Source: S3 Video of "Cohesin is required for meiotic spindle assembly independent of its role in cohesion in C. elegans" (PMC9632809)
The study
The authors film living C. elegans oocytes and embryos inside anaesthetised hermaphrodites to ask how chromosome structure, cohesin and sister chromatid cohesion relate to assembly of the meiotic spindle, which forms without centrosomes. They compare controls with several cohesin mutants.

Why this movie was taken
It shows the spo-11 rec-8 coh-4 coh-3 quadruple mutant, which lacks meiotic cohesin and the double-strand breaks that start recombination. Earlier work reported that it enters meiosis I with 24 separated sister chromatids. Green is mNeonGreen::tubulin (microtubules); red is mCherry::histone H2b (chromosomes). The caption gives the period as metaphase I through anaphase II, in utero. Single focal plane, spinning disk confocal, so not all chromosomes need be in view; focus was adjusted by hand. The methods give 15 s between image pairs and 65 nm pixels; whether the movie file keeps these exactly is not stated. One panel, no printed clock or scale bar.

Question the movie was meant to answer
How are microtubules organised around the chromosomes, and what do the chromosomes do, during the two meiotic divisions in this mutant?

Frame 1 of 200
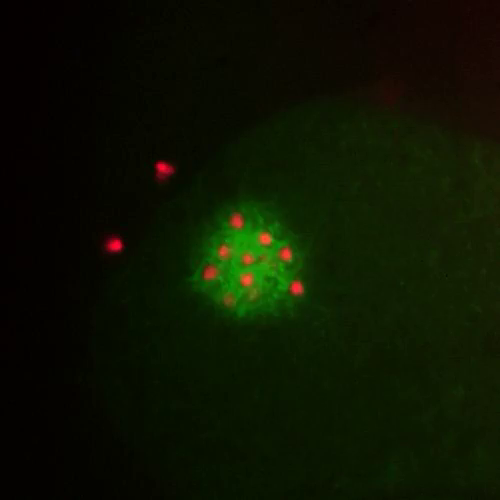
The cell is a C. elegans oocyte at the start of its meiotic divisions, its cytoplasm faintly outlined by unpolymerised mNeonGreen::tubulin. Oocytes lack centrosomes, so microtubules assemble around chromatin and motors and crosslinkers sort them into two poles. In wild type, six bivalents, each held together by a crossover and cohesin, align between those poles. Two rounds of segregation then follow, each discarding one set into a polar body. This mutant has no meiotic cohesin and no programmed breaks, so earlier work predicts 24 single chromatids. The experiment asks whether such unpaired chromatids can support bipolar spindle assembly, and how they behave when anaphase is triggered.

At present the oocyte has polymerised abundant microtubules near its edge, so nucleation around chromatin clearly works, but their organisation has failed: short, crisscrossing bundles form a roughly round mesh with no evident pole. About eight bright, compact H2b bodies and a few fainter ones are scattered through it with no metaphase plate. That already exceeds six bivalents and fits separated chromatids, with the rest probably out of focus. A bipolar spindle seen end-on could also look round, so later frames must test this. The two H2b bodies outside the oocyte carry no microtubule array and are probably sperm nuclei.

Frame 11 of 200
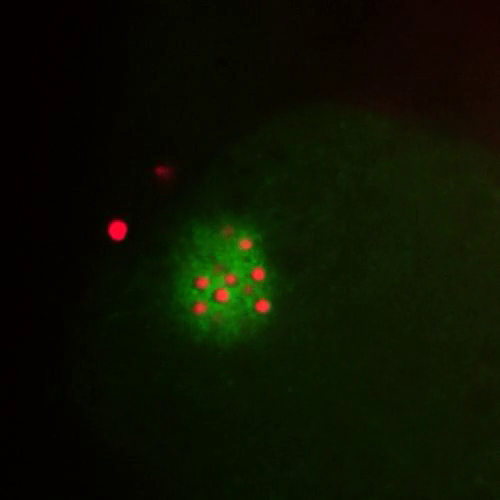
The oocyte maintains its microtubule mass but still does not sort it into a spindle. Through this interval, about 2.5 min if the 15 s spacing holds, the mesh stays broad and roughly round, without a tapered pole or a lasting long axis. Nucleation near chromatin therefore persists while polarity does not emerge, perhaps because cohesin-free single chromatids fail to support the factors that organise poles.

The H2b bodies remain compact and separate, shifting relative to one another without gathering into a plate. About seven bright and several faint bodies are now visible. Their scatter across changing focal planes weakens the end-on bipolar explanation without excluding it. The microtubule bundles look finer now, but the nuclei outside the cell also changed focus, so this is not good evidence of depolymerisation.

The mass and its chromatids drift together inside the oocyte, probably carried by cytoplasmic movement. No chromatid set separates, so anaphase I is not evident yet.

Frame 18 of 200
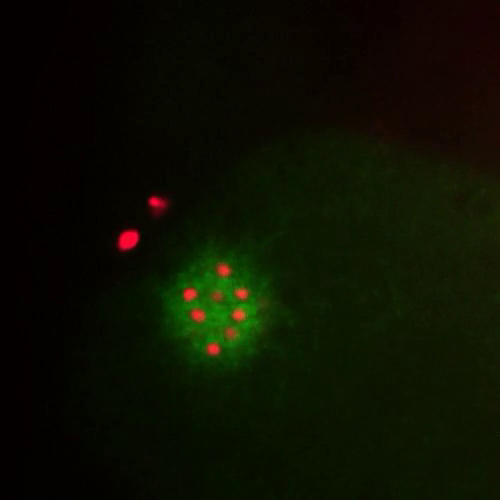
The oocyte keeps its chromatids dispersed through an apolar microtubule mass: over about 1.75 min, if the 15 s spacing holds, neither poles nor a metaphase plate appears. Some H2b bodies fade while others brighten, so the optical section is crossing chromatids at different depths. A plate viewed end-on should enter and leave focus more nearly as a unit, so this further weakens the end-on bipolar explanation.

In the second half of the interval, largely the same bodies persist, well separated and each embedded in microtubules. The array therefore retains the chromatids without sorting them; balanced pushes and pulls from randomly oriented microtubules could produce this, though forces are not measured here. Fine fibres fringe the mass on several sides, with no favoured axis.

The oocyte edge and the nuclei outside it shift roughly the same way as the mass, so most of the current drift is probably movement of the worm or uterus. No chromatid groups separate, so anaphase I is still not evident.

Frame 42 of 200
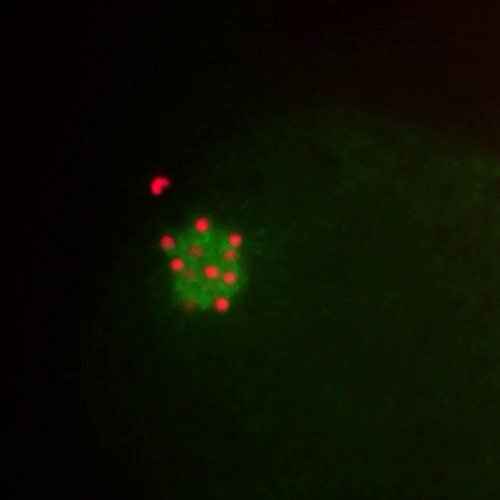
The oocyte is condensing its microtubule mass around the chromatids without giving it poles, the first sustained change in the array. Over about 6 min, if the 15 s spacing holds, the fibrous fringe is largely lost and the mesh becomes smaller and tighter, mostly in the second half. The chromatids do not draw together to match: their overall spread is similar, so several H2b bodies now sit at the rim, some bulging beyond the mesh. Microtubules seem to have been lost or pulled in from the periphery while those between chromatids persist. Focus contributes some uncertainty, but a shallower cut through the mass alone should also have narrowed the chromatid spread.

In wild-type oocytes, the anaphase-promoting complex triggers spindle shortening before anaphase. This compaction could be the apolar equivalent, meaning the cell cycle is advancing despite failed bipolarity; that is a guess. About a dozen bright and faint bodies are visible, still supporting separated chromatids. They form neither a plate nor two departing sets, so anaphase segregation is not evident.

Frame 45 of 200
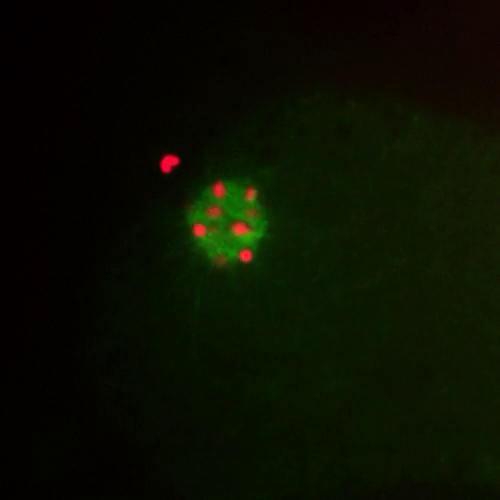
The oocyte is now drawing its chromatids in with the compacting array, still without giving it poles. Over about 45 s, if the 15 s spacing holds, the microtubule mass rounds up, and several H2b bodies that bulged beyond it now sit within its rim. The longest distance across the chromatid cluster shrinks modestly, by roughly a tenth, which suggests inward movement rather than only loss of peripheral microtubules. Crosslinkers and motors contracting a randomly oriented network could do this, although a change in focal depth could add to it: one outer chromatid fades almost out of view.

Two central chromatids approach and overlap, beside somewhat brighter microtubules. At one focal plane, this cannot show rejoining, and without cohesin a lasting bond is unlikely.

The mass also shifts relative to the nucleus outside the cell, apparently toward the nearby oocyte surface. In wild type, kinesin-1 activity already brings the metaphase spindle near the cortex (PMC12475937), and dynein is proposed to pull on it again as it rotates for anaphase (PMC7571700). A late pull of that kind is possible here, but rolling of the oocyte is too. No chromatid groups separate.

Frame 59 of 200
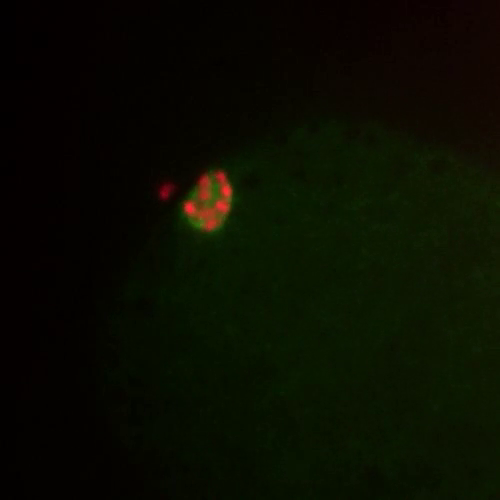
The oocyte has brought its apolar microtubule mass to the cortex and contracted it strongly. Over about 3.5 min, if the 15 s spacing holds, the gap to the nucleus outside the cell roughly halves, so my cortex suggestion now looks better than rolling alone. Wild-type spindles, already near the cortex, shorten after the anaphase-promoting complex activates and rotate as they do so (PMC10775986); this contraction probably reflects the same cell-cycle step without poles to rotate.

Contraction is steady and now draws in the chromatids: the mass loses about 60% of its area in this plane and about ten H2b bodies crowd together. A row on the cytoplasmic side keeps its order. The cluster shortens by roughly 30% in length and 40% in width, leaving the mass oval and roughly parallel to the cortex. Focus or rotation may contribute, because the outside nucleus dims. Fine fibres still radiate into the cytoplasm through most of the interval and become shorter and sparser near the end, while tubulin persists between chromatids. The chromatids approach each other rather than forming two departing sets, so segregation has not visibly begun.

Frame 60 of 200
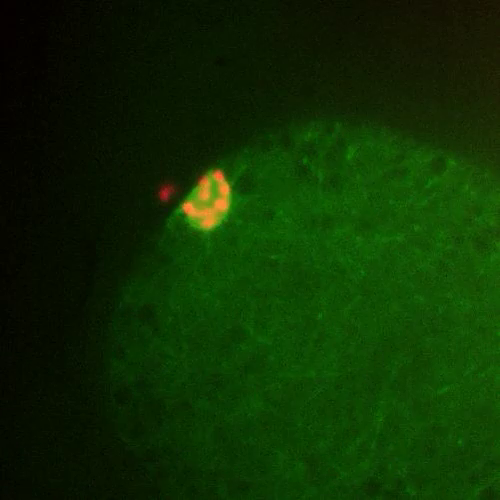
The oocyte has not visibly changed its meiotic state in this single step (15 s if the spacing holds). Tubulin brightens everywhere at once, including the background outside the cell, so this is a change in exposure or display scaling rather than a burst of polymerisation. The H2b bodies keep nearly the same arrangement, with no departing sets.

The brighter signal does clarify the anatomy. The microtubule mass lies directly against the oocyte surface, its outer side flattened along the cortex, which strengthens the case for cortical contact. Tubulin fills the spaces between chromatids, still without poles. The cytoplasm also holds a sparse meshwork of fine microtubules, as wild-type meiotic oocytes do, and a few fibres extend from the mass into it or along the cortex, so the contraction of the mass has not abolished its outer microtubules.

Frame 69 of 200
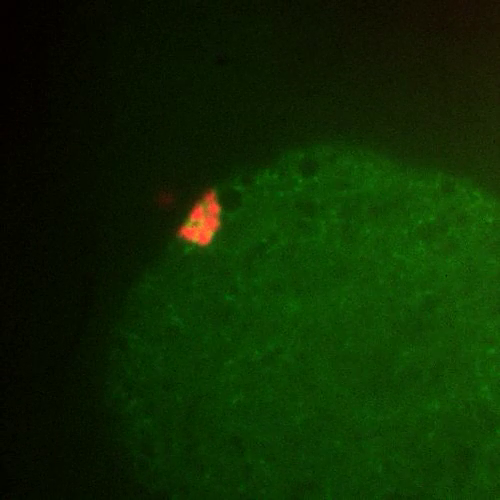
The oocyte is now dismantling the microtubule mass around its chromatids, while the chromatids stay together at the cortex. Over about 2.25 min, if the 15 s spacing holds, the tubulin rim on the cytoplasmic side disappears first, mostly in the first half. Tubulin between the H2b bodies then keeps fading and survives only in narrow gaps. Cytoplasmic fibres persist, so the loss is local to the meiotic array rather than general depolymerisation or bleaching, although a focus shift could contribute: the nucleus outside the cell fades.

The H2b cluster becomes wedge-shaped and thins by about a fifth across, while its length along the cortex falls by less than a tenth. The chromatids are therefore still drawing together as the tubulin goes, mainly across the width of the cluster.

Wild-type anaphase I retains microtubules between two departing chromosome sets. Here neither a tubulin-rich zone between two sets nor any separation appears in this plane. The oocyte is probably passing through anaphase I timing without poles or a central array to move chromatids apart, but no cell-cycle marker confirms this.

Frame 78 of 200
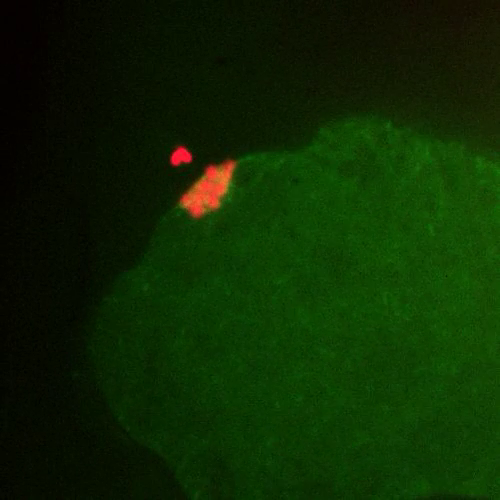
The oocyte's cortex has begun to deform, probably because it has entered the contractile phase of anaphase I, while its chromatids remain one undivided cluster. Shallow concavities and broad lobes develop along the surface on both sides of the cluster. They begin before a refocusing midway, which sharpens the sperm nucleus outside and exaggerates them, and on one side they deepen afterwards with that nucleus still sharp, to about 1 µm if the stated pixel size holds. In wild type, shallow ingressions form throughout the oocyte cortex during anaphase I while a furrow closes around the polar body (PMC10569601). That would fit here, although pressure from the uterus could also bend the cell.

Just before the refocusing, the cluster bulges slightly beyond the adjoining surface for about 45 s, but no furrow closes around any of it. Once in focus, the chromatids lie flush with the surface and spread along it, the band lengthening by roughly 15% in a minute without forming two sets. The low tubulin level persists after the refocusing, so the loss from the array is real and not just a focus effect. What remains is a weak mesh between the chromatids that trails from the cluster's ends along the cortex. Cytoplasmic fibres look sparser, but the new focal plane could explain that.

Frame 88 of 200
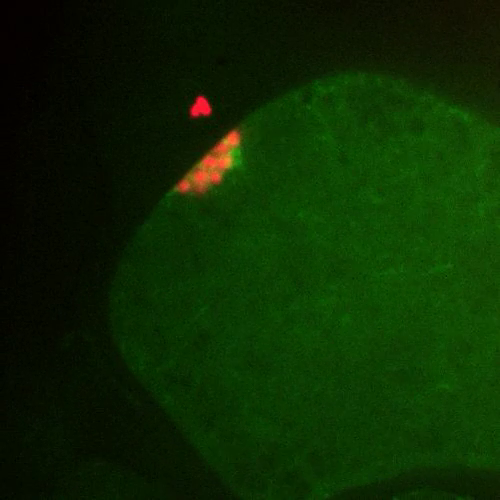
The oocyte appears to be leaving the contractile phase without having expelled any visible chromatids. Over about 2.5 min, if the 15 s spacing holds, the concavity beside the chromatid cluster persists through most of the interval, then smooths out quickly near the end, leaving the surface evenly convex. This transience fits the relaxation of actomyosin after anaphase I, but the whole cell also shifts in the uterus, so release of outside pressure remains possible. No furrow closes around chromatids. The H2b body outside was there from the start, so it is not a new polar body.

The cluster lengthens along the cortex by roughly a fifth, and about ten H2b bodies become easier to distinguish, still as one group. Cortical flattening could spread them, though focus or rotation may contribute. Tubulin persists between them, and a small brighter patch appears late on the cytoplasmic side near one end. This could be early microtubule regrowth for meiosis II, but one local patch does not establish that.

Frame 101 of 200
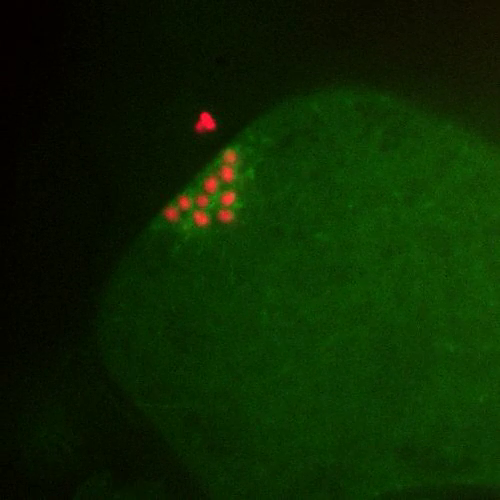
The oocyte is probably starting to assemble its meiosis II microtubule array around chromatids it never divided. Over about 3.25 min, if the 15 s spacing holds, tubulin among the chromatids first falls to a low level. The local patch I suggested as early regrowth fades with it, so that reading was premature. Late in the interval, tubulin rises throughout the cluster, and fine fibres extend from its cytoplasmic side and ends. This regrowth fits the microtubule disassembly and reassembly between divisions, though no cell-cycle marker confirms it.

The chromatids loosen as the old array fades, before tubulin clearly recovers, so loss of the contracted network may have released them; new microtubules may then push them apart. The cluster reaches over twice as far into the cytoplasm with little net change along the cortex, although rotation or focus may contribute. About nine distinct H2b bodies, well above the six expected after a normal anaphase I, form no plate. The new array has no evident poles, and no chromatids have visibly entered a polar body.

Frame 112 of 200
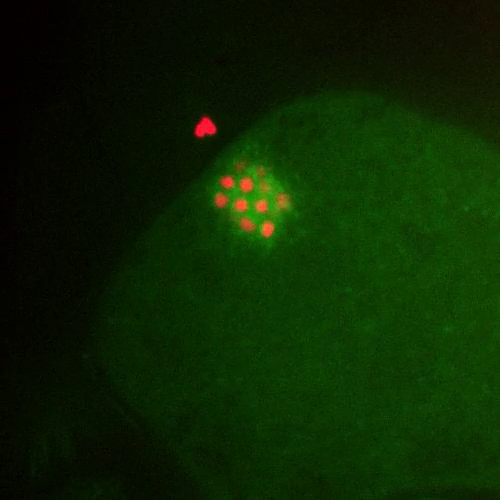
The oocyte has now rebuilt a substantial microtubule array around its undivided chromatids, which strengthens the meiosis II reading, and again the array is apolar. Over about 2.75 min, if the 15 s spacing holds, tubulin rises between the H2b bodies and spreads into a fibrous mesh around them, with short fibres fringing several sides but no lasting poles or long axis. It resembles the meiosis I mass, so the failure to sort microtubules recurs in the second cycle.

As the mesh grows, the band of chromatids flattened along the cortex rounds up, mostly in the first half, with its outlying end drawn inward. The whole mass then pulls away from the surface. Growing microtubules may gather the chromatids and push off the cortex, perhaps with weakened cortical tethering, although rotation or focus could contribute. Roughly eleven bright and faint bodies are visible, still without a plate, and none is left behind at the cortex in this plane, as expected if no polar body formed.

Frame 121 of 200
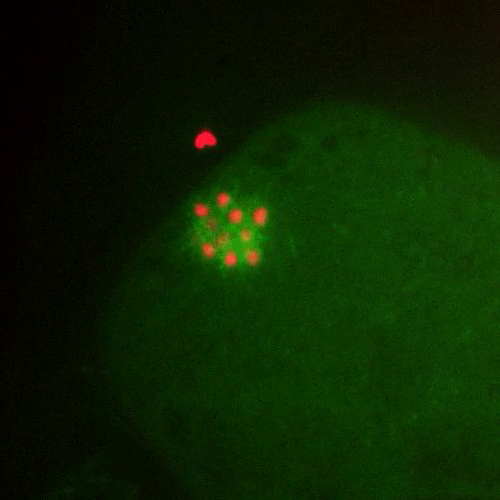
The oocyte maintains its meiosis II microtubule array in the same apolar state: over about 2.25 min, if the 15 s spacing holds, the mesh stays dense and roughly round. Short fibres fringe several sides, but their prominence fluctuates and no side becomes a stable pole. Nucleation around chromatin therefore continues without the sorting that would make a bipolar spindle.

The chromatids stay dispersed within a similar overall width. Different H2b bodies sharpen and fade while the sperm nucleus outside remains in focus, so the array may be turning or its chromatids shifting in depth, although slight refocusing could contribute. About ten bright and faint bodies are now visible, many near the periphery around a tubulin-rich interior; this is not a metaphase plate.

The whole mass slides along the cortex relative to the sperm nucleus, probably through cytoplasmic flow or oocyte rolling. It does not retreat farther from the surface, so the detachment I described was limited. No chromatid sets separate, and anaphase II is not evident.

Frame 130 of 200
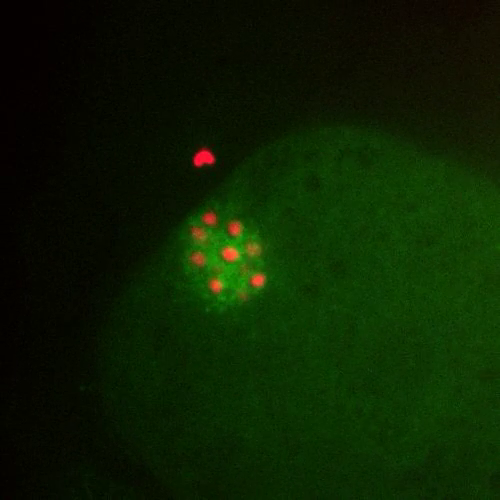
The oocyte keeps its meiosis II array apolar while its chromatids make local adjustments within it. Over about 2.25 min, if the 15 s spacing holds, the microtubule mesh becomes slightly oval, but only clearly so at the end, and neither end tapers into a pole.

Several central H2b bodies keep the same neighbours throughout, so the mesh probably behaves as a linked network that holds chromatids in place. The hold is not rigid: two bodies on the side farthest from the sperm nucleus roughly double their spacing over most of the interval, while two central ones stay equally far apart. Local microtubule growth or sliding could push that pair apart, but without a shared axis this is not segregation.

Other bodies fade or appear at the edges while the sperm nucleus stays sharp, again suggesting tilting or movement in depth. About ten remain visible without a plate. The mass and sperm nucleus mostly shift together, probably from worm or uterine movement, and anaphase II is still not evident.

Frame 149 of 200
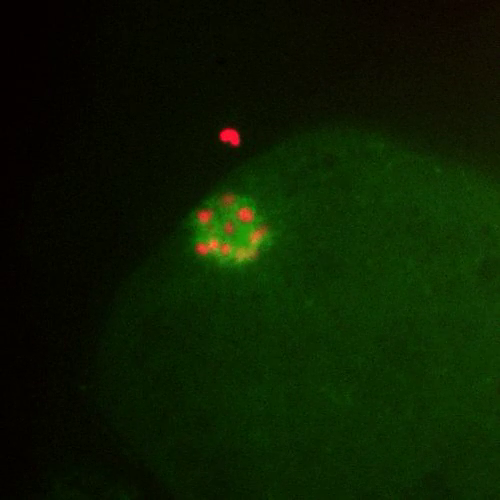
The oocyte is probably starting the meiosis II counterpart of its earlier compaction, again without making poles. For most of this interval, about 4.75 min if the 15 s spacing holds, the mesh stays broad, with fibres fringing several sides. In roughly the last third the fringe retracts and the mass shrinks, but only slightly, while its tubulin becomes more concentrated, most clearly along the cytoplasmic side. The mass also moves nearer the sperm nucleus and close against the cortex. Fringe loss, contraction and cortical approach also came together in meiosis I, so activation of the anaphase-promoting complex again seems likely, though unmarked.

For a little over 2 min in the middle, seven H2b bodies ring a central one, resembling an end-on metaphase rosette. The pattern lasts long enough to show that these chromatids hold their places in the mesh, but microtubules surround them irregularly. When it breaks up, further bodies come into view on one side, so they were not all in one plane, and I do not read it as a metaphase plate. As contraction begins, several chromatids crowd along the cytoplasmic side, perhaps pulled in by the shrinking network; tilt or focus could contribute. No two sets separate, so anaphase II segregation is not evident.

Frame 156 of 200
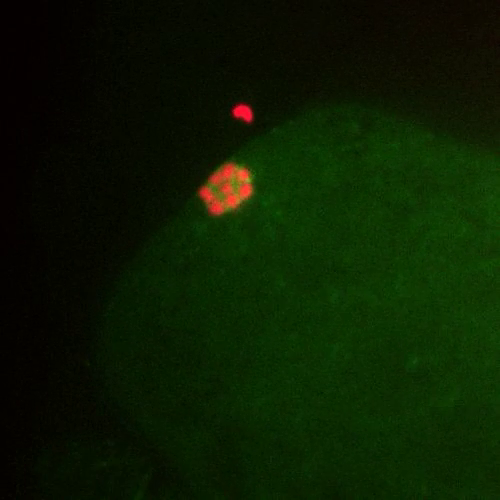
The oocyte is now contracting its meiosis II array fully onto its chromatids, repeating its meiosis I behaviour and strengthening the view that anaphase II timing has begun. Over about 1.75 min, if the 15 s spacing holds, the mass steadily loses roughly half its area in this plane. The peripheral mesh thins and tubulin persists mainly in gaps between H2b bodies. Microtubule loss and network contraction probably act together, and the chromatids move inward from the start, whereas in meiosis I the mesh first tightened around them.

About ten H2b bodies crowd into a ring with one or two inside. In the second half they largely keep their neighbours while closing their gaps, as expected if a linked network pulls them together. Some faint bodies brighten while the sperm nucleus stays similar, so chromatids may also be drawn in from other depths, though tilt could contribute.

The mass stays against the cortex and ends slightly elongated along it. No poles form and no two sets depart, so contraction is not segregating chromatids here.

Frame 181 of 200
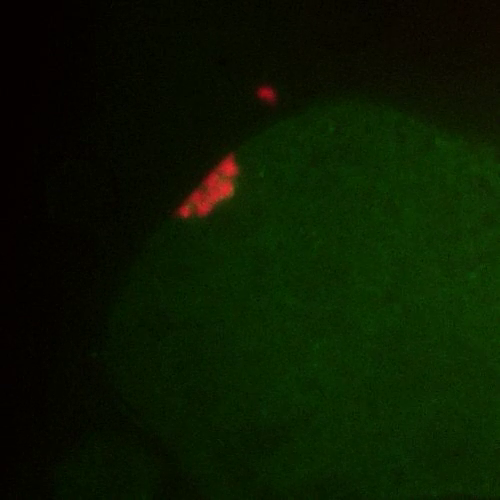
The oocyte is completing its anaphase II-like contraction and then pressing the undivided chromatids flat against the cortex, much as in meiosis I. Over about 6.25 min, if the 15 s spacing holds, tubulin between the H2b bodies falls sharply within roughly the first minute as their gaps close. After that only weak tubulin remains, mainly in narrow gaps and along the cytoplasmic side.

From about two minutes in, the cluster steadily lengthens along the cortex by roughly 40% and thins toward it, with its outer side nearly straight. Cortical attachment or flow could spread chromatids no longer held by a dense microtubule network, although tilt may contribute: the sperm nucleus fades late, suggesting a change in depth.

About seven or eight H2b bodies remain distinguishable in one group. No second set departs and no furrow appears; the nearby surface stays smoothly convex, without the broad deformations of meiosis I. The chromatids have not visibly decondensed, so meiotic exit is not yet evident.

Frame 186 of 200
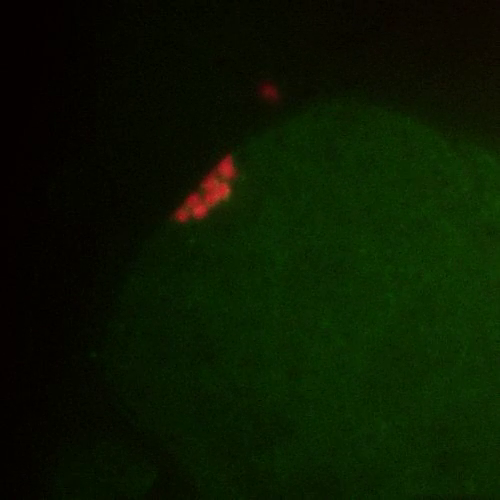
The oocyte keeps its undivided chromatids pressed against the cortex after the meiosis II contraction, with only slight further spreading over about 75 s if the 15 s spacing holds. The cluster lengthens along the surface by perhaps 5% and thins a little, and about seven H2b bodies keep their order while the gaps between them become clearer. This continues the flattening at a slow pace, but the sperm nucleus fades steadily, so a deepening focus shift could account for much of it.

Only weak tubulin remains in those gaps and on the cytoplasmic side, and no new array grows. The chromatids therefore hold their positions without a dense microtubule network, probably through cortical attachment or chromatid-to-chromatid contact.

A shallow dip appears late in the oocyte surface, well away from the cluster. It could be cortical contraction, but it is too brief to interpret. No furrow, departing chromatid set or decondensation is visible.

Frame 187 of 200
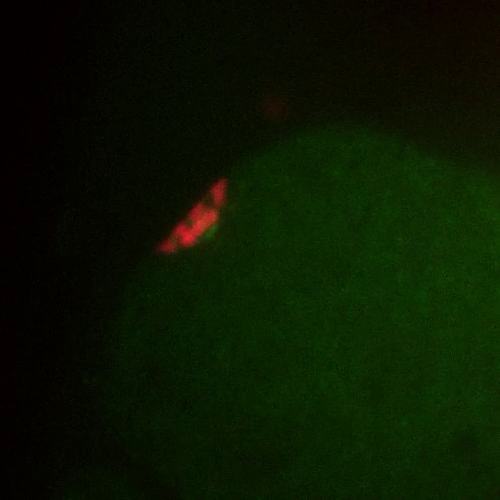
The oocyte has probably not changed its meiotic state in this single step (15 s if the spacing holds); the worm or uterus seems to have moved and brought a different depth of the oocyte into focus. The oocyte surface and the chromatid cluster shift roughly together, and the sperm nucleus outside almost vanishes.

The chromatids remain one band pressed against the cortex. The band looks roughly 10% longer and thinner, about twice the lengthening of the previous 75 s in a single step, so this is better explained by a new section or tilt than by sudden cortical spreading. The gap before the H2b body at the end nearest the sperm nucleus is clearer, but one chromatid standing apart is not a segregating set.

A small tubulin patch is now distinct on the cytoplasmic side. It probably belongs to the weak residual tubulin already seen there, newly in focus, rather than regrowth. No furrow or decondensation is visible.

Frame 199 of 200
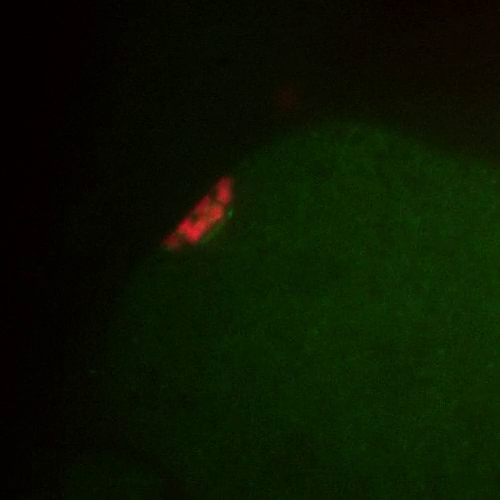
The oocyte ends the recorded period with its chromatids still in one undivided band against the cortex. Over about 3 min, if the 15 s spacing holds, the band's length hardly changes, so the flattening has stalled and the jump I attributed to a new section was not the start of faster spreading. The H2b bodies keep their order, with the ends only slightly blunter, which focus could explain. They remain compact, without clear decondensation.

Tubulin on the cytoplasmic side is not a fixed remnant: the patch spreads into a thin strip, nearly vanishes, then returns as a strip with a small bright spot nearer the sperm nucleus. A few dynamic microtubules probably persist there, though focus may contribute; they do not rebuild an array.

In both divisions, the oocyte assembled an apolar microtubule mass, then contracted it at the cortex, with no visible segregation or polar body in this plane. Cell-cycle progression thus appears to continue without spindle bipolarity.

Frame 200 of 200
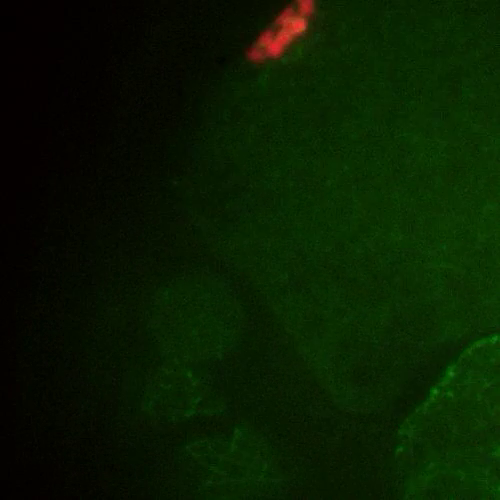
The oocyte has probably not changed its meiotic state in this last step (15 s if the spacing holds). The worm or stage has moved, carrying the oocyte and its chromatids together in one large, abrupt displacement. The chromatids remain a single band against the cortex, at nearly the same angle and in a similar order, although the end nearest the sperm nucleus now meets the edge of the view. The visible bodies stay compact, with no second set or furrow.

Weak tubulin still lies on their cytoplasmic side, but the bright spot is gone and a faint tuft appears beyond the other end. That could be microtubule turnover, but a new focal depth explains it equally well.

The move also reveals the oocyte's tapered far end and neighbouring cells with clear microtubule networks, one with tubulin-rich foci along its edge. These are probably somatic cells and perhaps another oocyte or embryo, though nothing here identifies them.

